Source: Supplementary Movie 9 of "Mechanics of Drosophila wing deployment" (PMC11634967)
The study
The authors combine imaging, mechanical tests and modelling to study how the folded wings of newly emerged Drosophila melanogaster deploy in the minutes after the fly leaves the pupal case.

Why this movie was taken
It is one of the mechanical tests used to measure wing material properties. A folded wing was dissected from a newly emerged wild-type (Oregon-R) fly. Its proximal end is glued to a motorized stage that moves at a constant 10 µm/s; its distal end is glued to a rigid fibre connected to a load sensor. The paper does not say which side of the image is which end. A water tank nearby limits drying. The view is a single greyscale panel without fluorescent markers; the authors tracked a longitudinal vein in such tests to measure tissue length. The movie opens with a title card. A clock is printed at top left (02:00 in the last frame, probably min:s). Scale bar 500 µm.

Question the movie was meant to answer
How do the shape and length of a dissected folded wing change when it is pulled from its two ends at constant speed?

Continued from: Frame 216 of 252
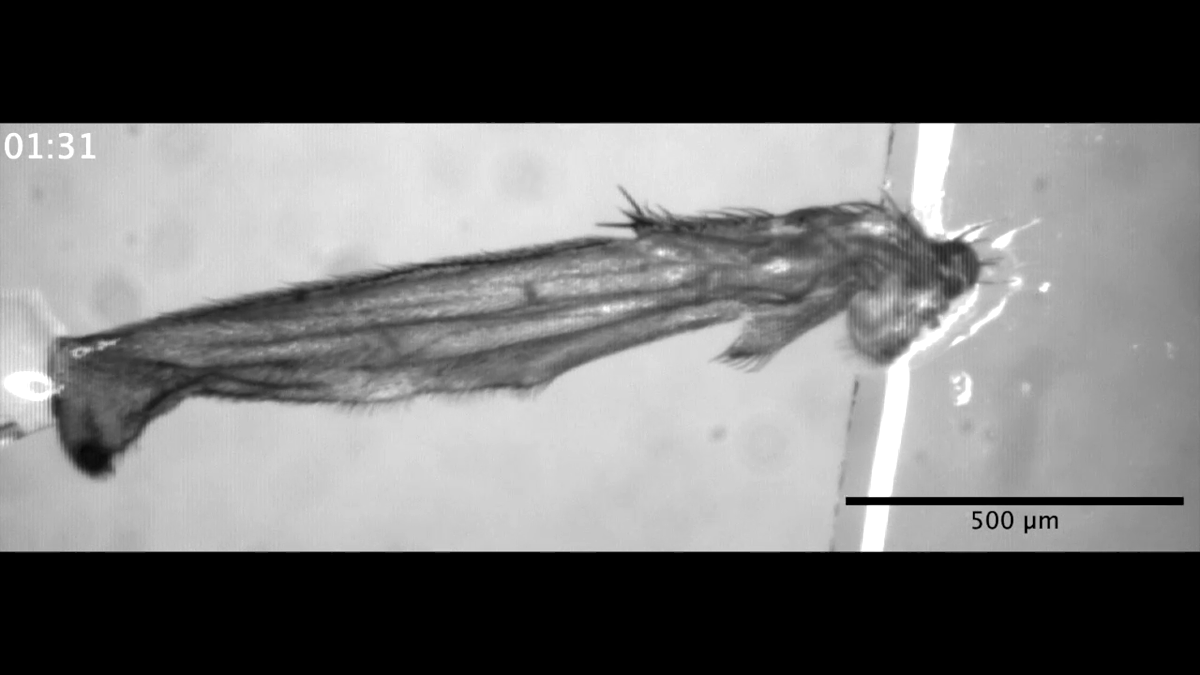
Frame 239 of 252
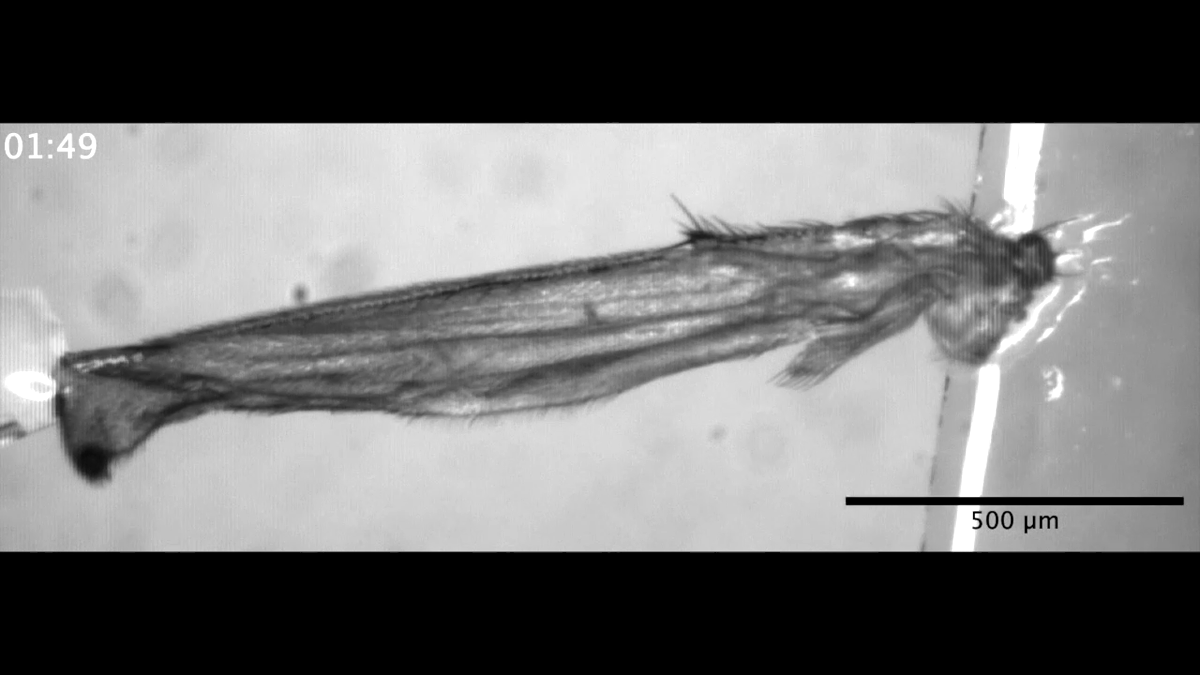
The wing has now been drawn to about twice its starting span, roughly 1.48 mm at 01:49, but most of the newest length comes from its distal end. Tissue between the fixed end and the distal crossvein lengthens by about 15% and supplies some two thirds of the gain. From that crossvein to the large marginal bristles the blade extends only about 2%, so its middle has nearly stopped stretching. The hinge region still adds about 0.03 mm, and the possible alula lags farther behind the rounded basal lobe as their shared fold is drawn out.

The hook keeps opening into a triangular fan and the posterior kink smooths into an even, hair-fringed curve, while the anterior edge keeps sliding along the fixed grip. Tissue is thus probably paid out from folds, and perhaps from a yielding attachment, rather than strained evenly. Mid-blade width hardly changes.

The hinge tip, which had kept pace until now, lags the plate by about 0.02 mm, probably through glue yielding or slip as load rises. Stage travel thus overstates wing extension, which is why tracking a vein matters. No sudden give suggests tearing.

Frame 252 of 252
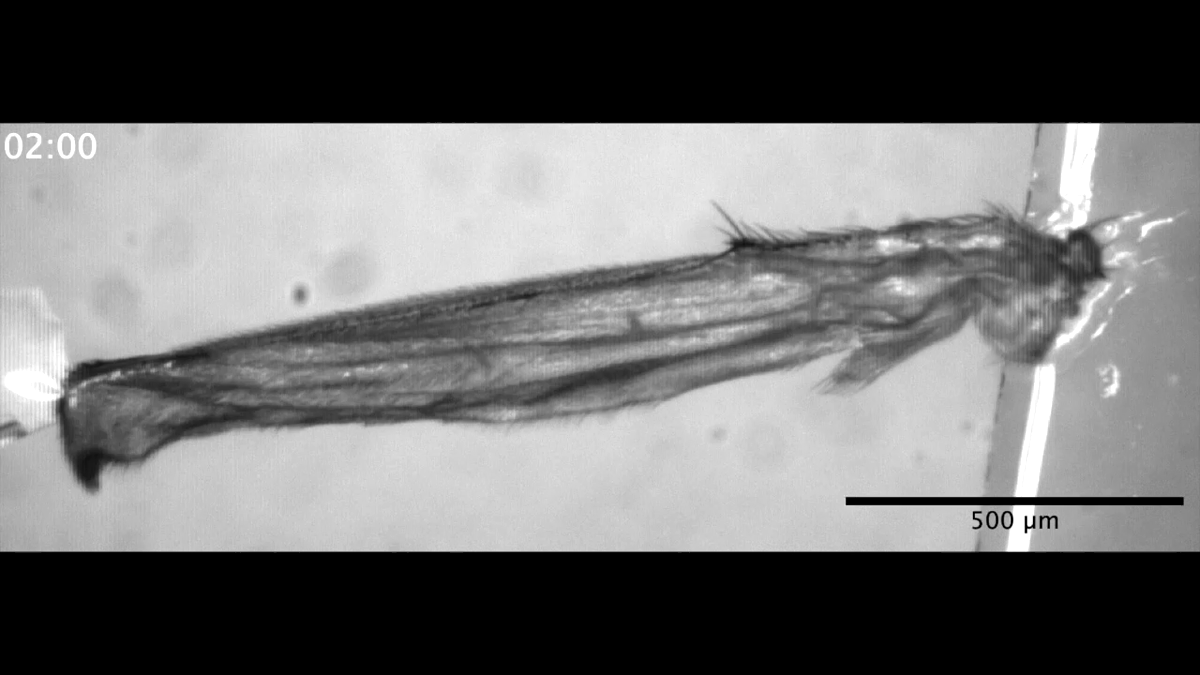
The wing's last gain, to about 1.54 mm or a little over twice its starting span, comes almost entirely from its distal part, so it is poor evidence for cuticle stretch. The plate keeps moving at about 7.5 µm/s, but the hinge folds, large marginal bristles and both probable crossveins travel together with nearly constant spacing, while tissue distal to the crossveins lengthens by about 10%. The distal bias of the previous interval has therefore grown stronger.

The anterior edge goes on sliding along the fixed grip, somewhat faster than before, and the opened hook is drawn farther toward the blade, its dark tip turning to a narrower profile in the last seconds. Tension is probably unfolding or twisting this distal tissue, or making the attachment slip, which would spare the rest of the wing further strain. The hinge again lags the plate slightly.

No tear is visible. The blade is long but still narrow and pleated, so axial pulling has not reproduced the broadening of natural deployment.

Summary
A newly emerged fly's wing is two epithelial sheets with soft cuticle, folded in the pupal case and normally opened by hemolymph pressure. Here an axial pull replaces that pressure. After the title card and about 6 s of stillness, the wing lengthens steadily from about 0.72 mm (00:00) to 1.02 mm (00:43), 1.23 mm (01:12) and 1.54 mm (02:00).

Until about 00:43 the wing mainly spends its folds: the tuck in the anterior margin and a cleft on the posterior edge open, and the S-shaped veins or fold edges turn parallel. By 00:59 that margin is nearly straight. The blade nevertheless keeps extending: its two probable crossveins separate by roughly 15% between 01:12 and 02:00, so cuticle and veins probably stretch or lose fine wrinkles. The hinge region extends most from about 01:12 to 01:49. Throughout the later pull, more than half of the gain lies distal to both crossveins, rising to about two thirds after 01:31 and over four fifths after 01:49. There the hook opens and the edge slides along the grip. No tear is visible, and the blade remains narrow and pleated.

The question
Pulled at its ends, the folded wing roughly doubles its end-to-end span in 2 min, changing from an arched, tucked shape to a long, nearly straight, narrow blade. It first unfolds, then probably extends its tissue as well, without broadening; its posterior pleats and distal hook are not fully opened.

The movie answers this partly. Frames 102–252 show shape and span clearly, and 156, 192 and 252 show the main stages. The study reports almost no force up to an apparent stretch of about 1.25, which this span passes near 00:27 if length is measured the same way. The split between unfolding and tissue strain stays unclear here because no vein trace or force is displayed, and both ends shift at late times, so doubling of span is not doubling of tissue length. The plate also moves at about 7–8 µm/s for most of the pull by printed clock and scale, below the stated 10, for unknown reasons.

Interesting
1. The probable crossveins keep separating after the anterior margin straightens, by less in each interval after 01:12. This could mean real cuticle strain or flattening of microscopic wrinkles; the study reports wrinkles with enough surface to flatten without stretching. I am fairly sure of the separation, less of its cause. Because each wing-blade cell normally makes one hair, hair spacing and cuticle profile at high magnification during pulling would distinguish them.

2. Extension is uneven: the distal blade leads throughout, the costal and hinge region yields mainly from 01:12 to 01:49, and the middle of the blade nearly stops after 01:31. Hinge tissue may be stiffer, or its thick folds may need more tension to open, and distal tissue may be paid out from folds or the grip. I am confident of the pattern, not the cause. Pulling isolated blade and hinge pieces with force recording would test this.

3. The distal hook opens late: its inner pleats stay until about 00:59, then smooth out as the hook fans toward the blade, yet part of it and the posterior pleats outlast a doubling of span. Fold layout may reserve tissue for sideways spreading under pressure, or these parts may simply lie off the line of pull. This is a guess. Inflating a dissected wing, pulling it crosswise, or changing the grip position would separate these.

